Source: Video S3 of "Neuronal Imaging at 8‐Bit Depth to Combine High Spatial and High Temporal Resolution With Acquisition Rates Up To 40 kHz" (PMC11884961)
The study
The authors test whether a fast CMOS camera recording at 8-bit depth, with neighbouring pixels combined offline, can follow calcium or voltage dye signals in mouse brain slices.

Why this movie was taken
It is the 10 kHz calcium example. One layer-5 pyramidal neuron in a neocortical slice (C57BL/6j mouse, about 4 weeks old) was filled through a patch pipette with the low-affinity calcium indicator OG5N. A brief current pulse in the soma evoked an action potential. Top: still grey fluorescence image of the apical dendrite, spanning layer 5 to layer 1; no label says which end is nearer the soma. Below: fractional fluorescence change (ΔF/F0), blue 1% to dark red 4%; values below 1% and dark pixels are blank. Right: somatic membrane potential, -80 to 20 mV (the caption says left). Data are median-filtered; the paper's traces average nine trials. Frames are 100 µs apart, about 6 ms in all; some file frames may be repeats. Scale line 720 µm.

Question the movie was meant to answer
Where and when does dendritic calcium fluorescence change relative to the somatic action potential?

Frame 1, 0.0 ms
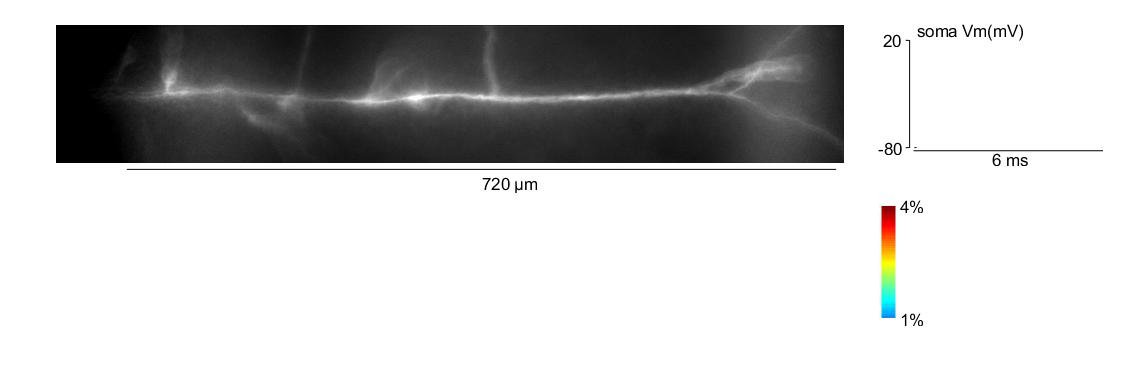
This layer-5 pyramidal neuron sends its apical dendrite from layer 5 toward layer 1, giving off thin side branches along the trunk. At one end the trunk splits into diverging branches. This is probably the start of the tuft, which would put the soma toward the opposite, oblique-bearing end, although nothing in the frame labels it.

In such cells, a spike starting in the axon near the soma normally invades the dendrite backwards, sustained by dendritic sodium channels and shaped by potassium channels. The depolarisation opens voltage-gated calcium channels, and calcium enters down its steep gradient. OG5N binds calcium weakly and re-equilibrates fast, so its fluorescence should follow the rise in free calcium closely, and the slope of that rise roughly reports the calcium current. The experiment asks where along the trunk, and how long after the somatic spike, this entry appears.

The neuron is now at rest: the first sliver of the somatic trace sits close to -80 mV, and no dendritic site exceeds the 1% ΔF/F0 threshold. At this voltage most high-threshold calcium channels should be shut. The blank map cannot exclude smaller calcium changes, and the bright trunk in the still image reflects dye filling and dendrite thickness, not activity.

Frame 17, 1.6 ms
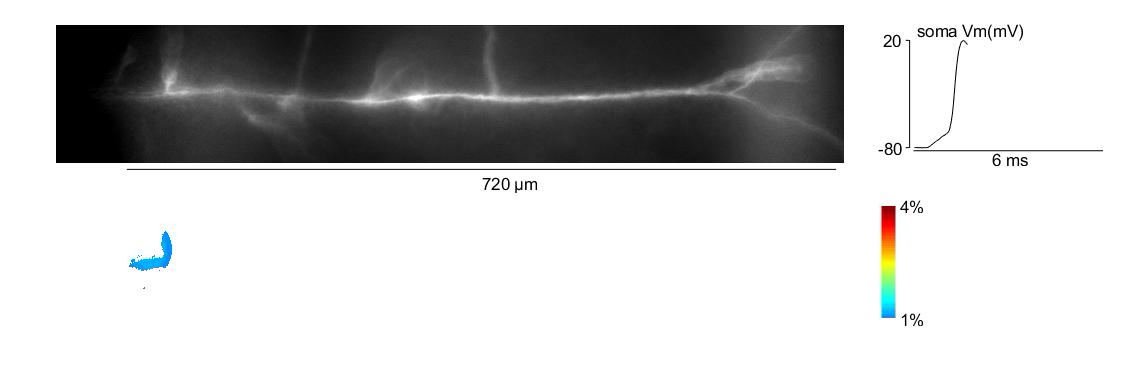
The neuron has fired, and calcium is now entering the dendrite at the end opposite the tuft. The injected current slowly charges the soma from -80 to roughly -65 mV. Then the voltage shoots up to about 20 mV within half a millisecond, presumably as sodium channels open regeneratively. It peaks at about 1.5 ms and has just begun to fall.

OG5N stays below 1% through the whole upstroke and the peak. By 1.6 ms it is just above 1% along some 40 µm of trunk and in the adjoining side branch. This lag fits high-threshold calcium channels. In the proximal apical dendrite of such cells they start opening while the spike rises, but their current peaks only 0.5-0.8 ms after the local spike peak [PMC10899506], and calcium must then accumulate before the dye reports it.

The location supports the earlier guess that the soma lies toward this end. The rest of the trunk remains subthreshold, as expected if the spike is just starting to back-propagate, though a smaller or slower calcium rise there would look the same.

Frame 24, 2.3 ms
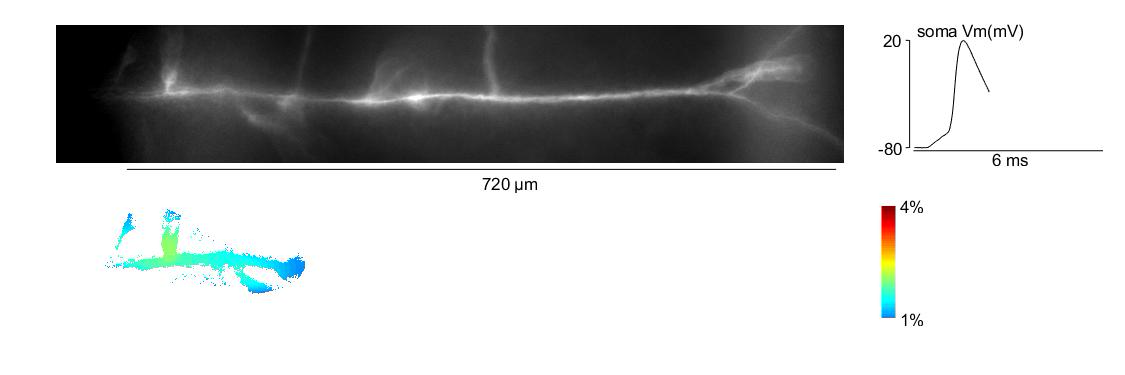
Calcium entry is now spreading along the trunk toward the tuft while the soma repolarises, as expected if the spike is back-propagating. Between 1.6 and 2.3 ms the 1% edge moves about 135 µm, roughly 0.2 m/s. Back-propagating spikes in rat layer-5 cells average about 0.7 m/s [PMC3812867], so the edge is probably too slow to be the spike itself. It also contains the time each site needs to build up enough calcium to cross threshold, and a smaller or slower rise farther out would cross later.

Oblique branches join in: the thin one nearest the presumed soma by 2.0 ms and one farther along by 2.1 ms, so the spike probably invades them too.

Near the first side branch, ΔF/F0 climbs to about 1.8% by 2.0 ms, then changes little beyond frame-to-frame flicker. Most of this rise accompanies the early fall of somatic voltage, now near -30 mV. That fits channels opened by the spike staying open through its falling phase, when the driving force on calcium increases; the brief levelling is too short to show that they have closed. The distal trunk and tuft remain below threshold.

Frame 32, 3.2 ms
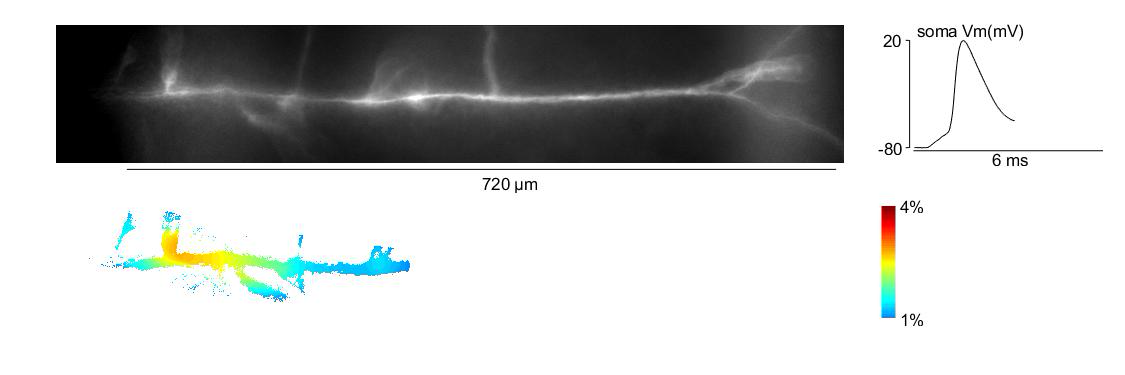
Calcium is still accumulating near the presumed soma, while more distal trunk is only now reaching detectable levels. Around the first side branch, ΔF/F0 climbs from about 1.9% to 2.6%, most of it by 2.6 ms. Meanwhile the soma repolarises from about -30 to -55 mV, its decline slowing. The dendritic spike is probably broader and later than the somatic one, keeping calcium channels open longer; slowly closing low-threshold channels could contribute.

The 1% edge advances about 105 µm toward the tuft, roughly 0.13 m/s, and the middle obliques cross threshold. This apparent slowing need not mean a slower spike: distal calcium stays near 1.2%, and weak signals cross threshold late. A gap in the trunk at 3.1 ms, filled both before and after, is probably noise around threshold rather than a separate site of entry. The smaller distal signal could reflect an attenuated spike, fewer channels or lower surface-to-volume ratio. The tuft remains below threshold.

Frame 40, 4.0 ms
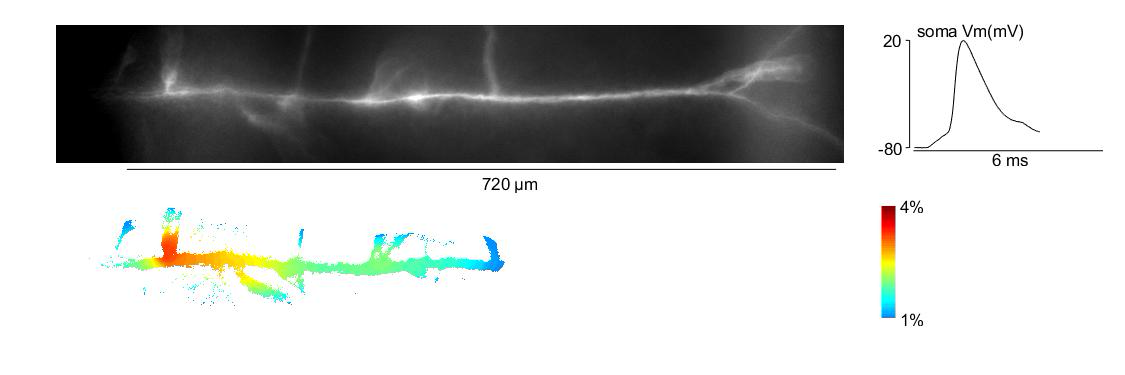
Calcium entry is now strongest, relative to what was already there, in the mid-trunk, while the region near the presumed soma gains more slowly. Between 3.2 and 4.0 ms, the trunk around the middle obliques climbs from about 1.2% to 1.9%; near the first side branch, ΔF/F0 rises unevenly from about 2.6% to 3.1%. This catching-up suggests that the weak distal signal at 3.2 ms partly reflected late entry, not only less of it.

The 1% edge advances another 95 µm or so, and the next thick oblique crosses threshold at 4.0 ms. Diffusion would need many seconds to cover that distance, so calcium must be entering locally, probably through channels opened by the spreading dendritic spike.

The soma pauses near -55 mV, then falls to about -65 mV. The bend comes near 3.4 ms, about 3 ms after the soma began to charge, and may mark the end of the injected pulse; before it, current returning from the depolarised dendrite could also help hold the voltage up. The tuft stays below threshold.

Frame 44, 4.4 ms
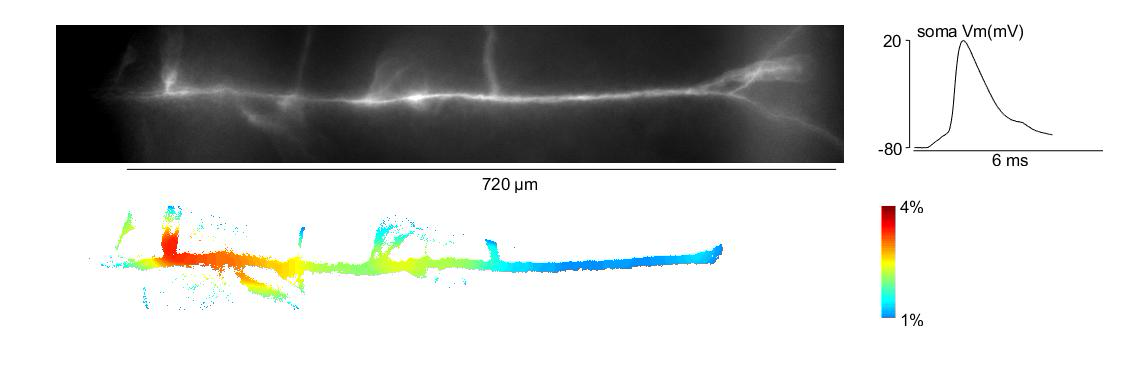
Calcium has now risen detectably along the whole apical trunk as far as the start of the tuft, while the soma drifts back toward rest, from about -65 to -68 mV. The 1% edge creeps about 45 µm past the thick oblique by 4.3 ms, with one isolated spot beyond it. About 175 µm more trunk then crosses threshold within 0.1 ms, implying nearly 2 m/s, too fast for back-propagation here.

This stretch sits almost uniformly at 1.1-1.2%, so calcium had probably been building along it, just below threshold, until a small rise or shared noise revealed it all. The edge therefore does not give conduction velocity, and the spike itself probably arrived earlier.

The trunk beyond the first side branch is still gaining: one oblique junction rises from about 2.1% to 2.6%, and the middle-oblique trunk from 1.9% to 2.3%, which suggests that local channels remain open. Near the first side branch ΔF/F0 swings between about 2.9% and 3.6% within 0.1 ms and ends near 3.3%, so its net change barely exceeds flicker. The tuft branches beyond the split stay blank; they may be too dim or simply still below threshold.

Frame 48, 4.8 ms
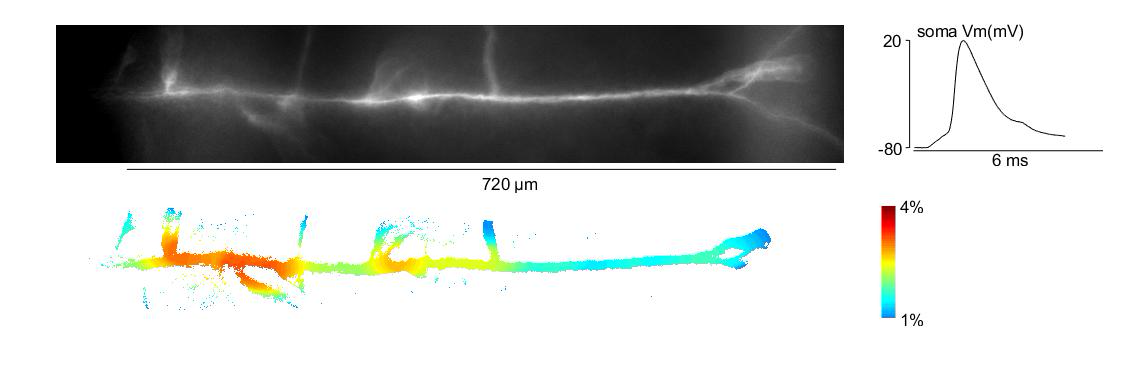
Calcium is now detectable in the start of the tuft, about 3 ms after the somatic peak, while the soma has slowed near -70 mV, still some 10 mV above its starting level. Beyond the split the thicker branch exceeds 1% for about 60 µm at 4.6 ms and the thinner for about 30 µm; both drop back at 4.7 ms and return by 4.8 ms. That flicker, like the brief trunk gap at 4.5 ms, means calcium there is hovering near threshold, so dimness alone did not keep these branches blank before.

The distal trunk gains more convincingly, from about 1.1% to 1.5%, so its channels probably opened late or stayed open under a delayed, broadened spike. The split runs slightly ahead of the trunk just before it, perhaps from thinner branches or more channels; this small rise is not evidence of a dendritic calcium spike.

The mid-oblique trunk climbs to about 2.7%, now above the trunk on its proximal side, near 2.1%, so the signal does not simply fall with distance. Near the first side branch ΔF/F0 dips from roughly 3.4% to 3.0%, within its flicker. It has hovered around 3.2% since 3.8 ms, so net entry there has slowed sharply, with no clear sign of clearance.

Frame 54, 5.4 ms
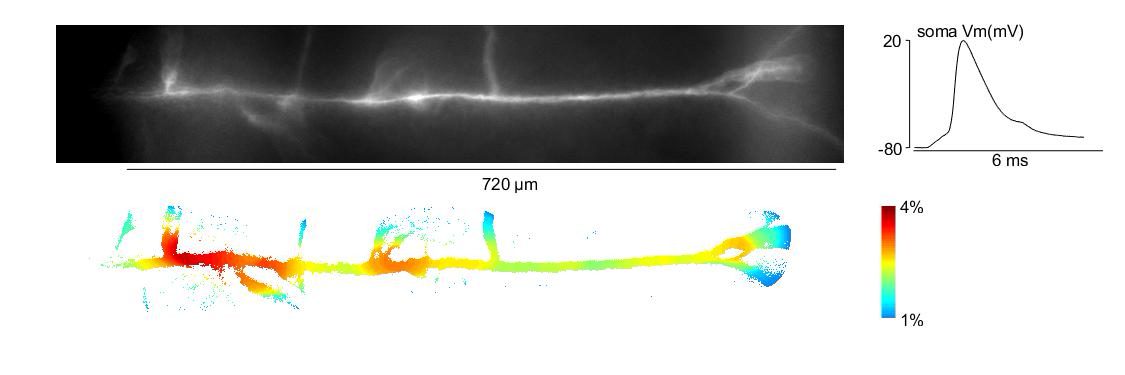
Calcium is now accumulating fastest along the distal trunk and the start of the tuft, nearly 4 ms after the somatic peak. ΔF/F0 at the split climbs from about 1.7% to 2.4%, and the base of the thicker branch from 1.6% to 2.6%, while the 1% edge moves farther along both branches. The distal trunk nearly keeps pace, from about 1.5% to 2.2%. The trunk at the split led it by roughly half a percent at 5.1 ms, but that lead has narrowed to about 0.2%, no more than flicker; the thicker branch stays clearer of it.

Models of layer-5 cells place a zone of dense calcium channels in the distal apical dendrite and tuft [PMC5945999], which would favour strong late entry here; thinner branches could also contribute. A full dendritic calcium spike remains unproven without local voltage.

The first side branch returns from about 3.0% to 3.3% and the mid-oblique trunk edges from about 2.6% to 2.9%. Both gains are less than half those around the split and close to flicker.

The soma flattens near -70 mV. Current returning from the later-depolarised dendrite may sustain this afterdepolarisation, although slowly decaying charge from the pulse could too.

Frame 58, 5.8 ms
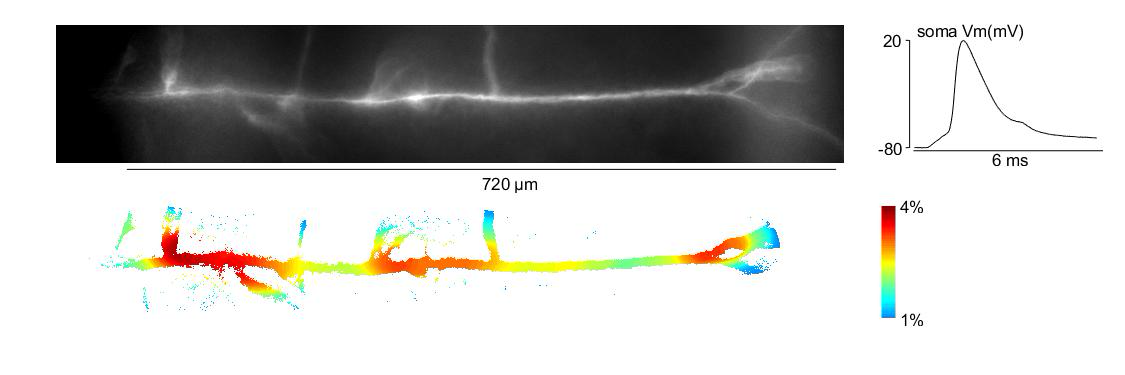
Calcium is still accumulating around the start of the tuft, about 4.3 ms after the somatic peak. ΔF/F0 in the last stretch of trunk before the split climbs unevenly from about 2.4% to 3.2%, and the thicker branch's base reaches a similar level. The split now matches the mid-oblique trunk, near 3.1%, while the distal trunk between them stalls at about 2-2.4%, so the split separates clearly from the trunk leading to it. This hotspot favours locally dense or longer-open calcium channels over a signal that simply weakens with distance. A local regenerative calcium component is possible but still untested.

The trunk between the middle obliques and the thick oblique also gains, from about 2.5% to 3%.

Farther along both tuft branches, the 1% edge retreats at 5.7-5.8 ms, most in the thinner one. These weak signals are probably hovering near threshold, so this is poor evidence of calcium clearance.

The first side branch edges from about 3.4% to 3.6%, within flicker. The soma remains near -71 mV, so somatic repolarisation does not mark the end of dendritic calcium accumulation.

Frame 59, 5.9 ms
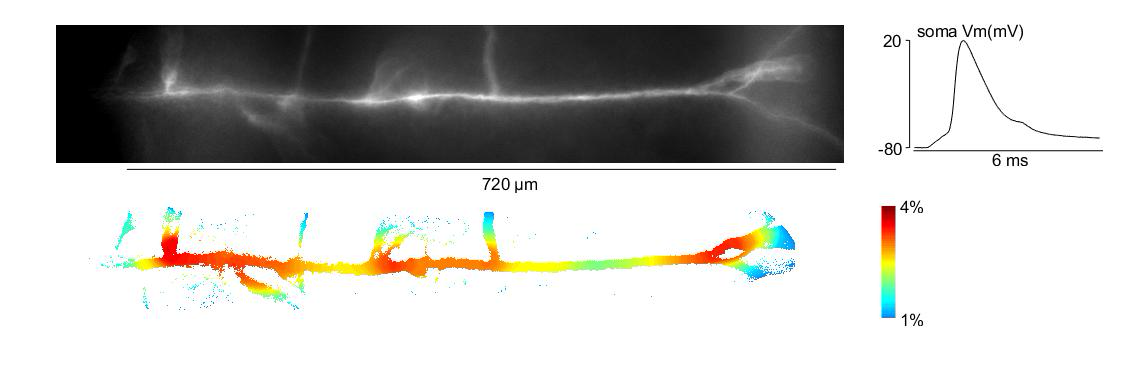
The dendrite largely holds its calcium pattern over this last 0.1 ms, with no clear new phase of entry or clearance. Near the first side branch, ΔF/F0 slips from about 3.6% to 3.4%, while the trunk between there and the middle obliques gains about 0.3% and a short stretch just before the split about 0.4%. Calcium clearance in such dendrites takes some tens of milliseconds, modelled with a 20 ms time constant [PMC10899506], and calcium diffuses well under a micrometre in 100 µs, so neither extrusion nor redistribution along the trunk explains these opposite changes. They are no larger than the frame-to-frame flicker seen before.

Both tuft branches again exceed 1% farther out, supporting the view that their retreat at 5.7-5.8 ms was threshold flicker. The hotspot at the split persists slightly above 3%, beyond a distal trunk that dips to about 2%.

With the soma still near -71 mV, every dendritic region retains calcium well after the somatic spike. The recording is too short to show its decay, or whether the tuft has peaked.

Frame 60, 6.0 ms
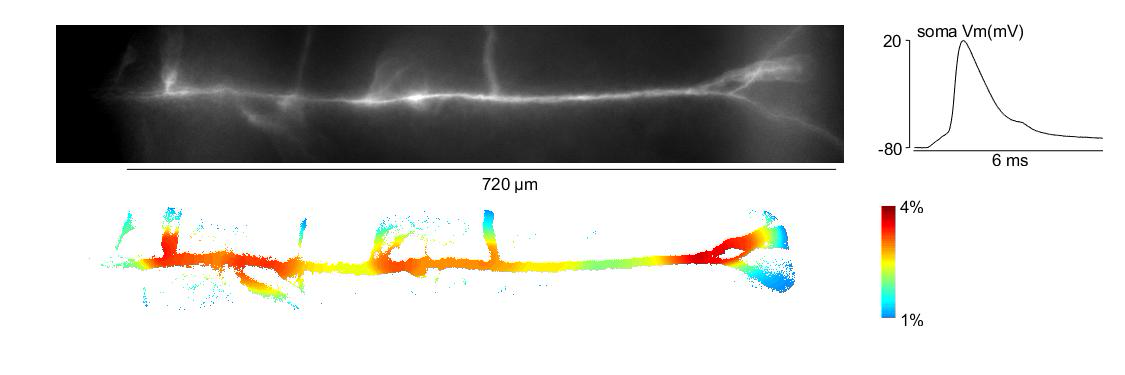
Calcium is probably still entering around the start of the tuft nearly 4.5 ms after the somatic peak. ΔF/F0 at the split rises from about 3.2% to 3.6%. This single step is not far beyond flicker, but it continues the climb from about 1.7% at 4.8 ms. More of the thinner branch also crosses 1%, although that edge has flickered before.

The split now matches or slightly exceeds the region near the first side branch, about 3.3%, and the mid-oblique trunk, about 3.1%. Between these sites the signal sags to about 2.4% ahead of the middle obliques and to about 2% in the distal trunk. Simple attenuation with distance cannot produce this pattern. Locally dense calcium channels, a prolonged depolarisation or a higher surface-to-volume ratio could, and background fluorescence could dilute the signal where the trunk is dim, as it is ahead of the middle obliques. The distal trunk is not dim, so dilution explains its low signal less well. Separating the other causes would need local voltage.

Most of the small trunk gain seen at 5.9 ms remains, too small a change to interpret. The soma stays near -71 mV, so its repolarisation is a poor guide to the tuft's calcium.

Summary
A layer-5 pyramidal neuron fires at the soma, and the spike probably back-propagates along the apical dendrite, opening voltage-gated calcium channels on the way. OG5N reports the accumulating calcium. The injected current depolarised the soma from -80 to about -65 mV, and a spike then peaked near 20 mV at about 1.5 ms. Calcium first exceeded 1% ΔF/F0 at 1.6 ms, at the end opposite the tuft, presumably nearest the soma, in the trunk and the first side branch. Other obliques followed from about 2.0 ms. By 3.1-3.2 ms detectable calcium reached the middle obliques, by 4.4 ms the trunk up to the tuft, and by 4.6-4.8 ms both tuft branches. Calcium kept building while the soma repolarised to about -71 mV, but near the first side branch the rise slowed sharply after about 3.8 ms. By 6.0 ms ΔF/F0 was about 3.3% near the first side branch, 3.1% at the middle obliques, 2% in the lowest part of the distal trunk and 3.6% at the split. Entry was local, because diffusion is far too slow. The start of the tuft was still rising, and no clearance was established.

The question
Partly. Where is answered well: calcium rises along the whole visible trunk, in obliques and at the base of the tuft. Three strong regions, near the first side branch, at the middle obliques and at the split, are separated by weaker trunk (5.8, 6.0 ms). The order of detection is also clear: the presumed proximal end just after the somatic peak (1.6 ms), the mid-trunk about 1.5 ms later, the distal trunk nearly 3 ms after the peak (4.4 ms) and the tuft about 3 ms after it (4.6-4.8 ms). A higher level, 2%, gives a similar order as far as the mid-trunk (about 2.4 and 4.1 ms), but the split (about 5.0 ms) reaches it before the distal trunk leading to it (about 5.3 ms). True onset is not resolved. The 1% cutoff delays weak signals, as the almost simultaneous appearance of the distal trunk at 4.4 ms shows. The edge moves at 0.1-0.2 m/s before then, against about 0.7 m/s for spikes in rat layer-5 cells [PMC3812867], so these times do not give spike speed. Peak and decay times are also missing, and the soma's position is inferred.

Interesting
1. ΔF/F0 around the tuft split runs ahead of the distal trunk from about 4.9 ms and, after a brief narrowing near 5.4 ms, stands well above it by 5.8-6.0 ms. This could mean dense calcium channels, as models of these cells assume near here [PMC5945999], or a local, possibly regenerative, depolarisation. I am fairly sure of the pattern, but not of the cause. In mouse visual cortex, reliable distal calcium signals to somatic spikes appeared only above about 50 Hz [PMC6974354], though with slower, genetically encoded indicators. Voltage imaging or a patch recording at the split, with calcium channel blockers, would separate the causes.

2. The soma stays some 10 mV above its starting level while tuft calcium rises. Late dendritic current may sustain this afterdepolarisation, but passive membrane charge left by the pulse could too, since rat layer-5 somata have time constants near 25 ms [PMC3812867]. My confidence is low. Recording soma and dendrite together, with dendritic channels blocked locally or the pulse shortened, would test it.

3. ΔF/F0 falls from base to tip in the first side branch and the thick oblique (4.4, 6.0 ms). The spike may weaken as it enters obliques, perhaps through potassium channels. My confidence is low to moderate, since defocus and background fluorescence could dilute the signal. Two-photon imaging of single obliques, before and after blocking A-type potassium channels, would test it.

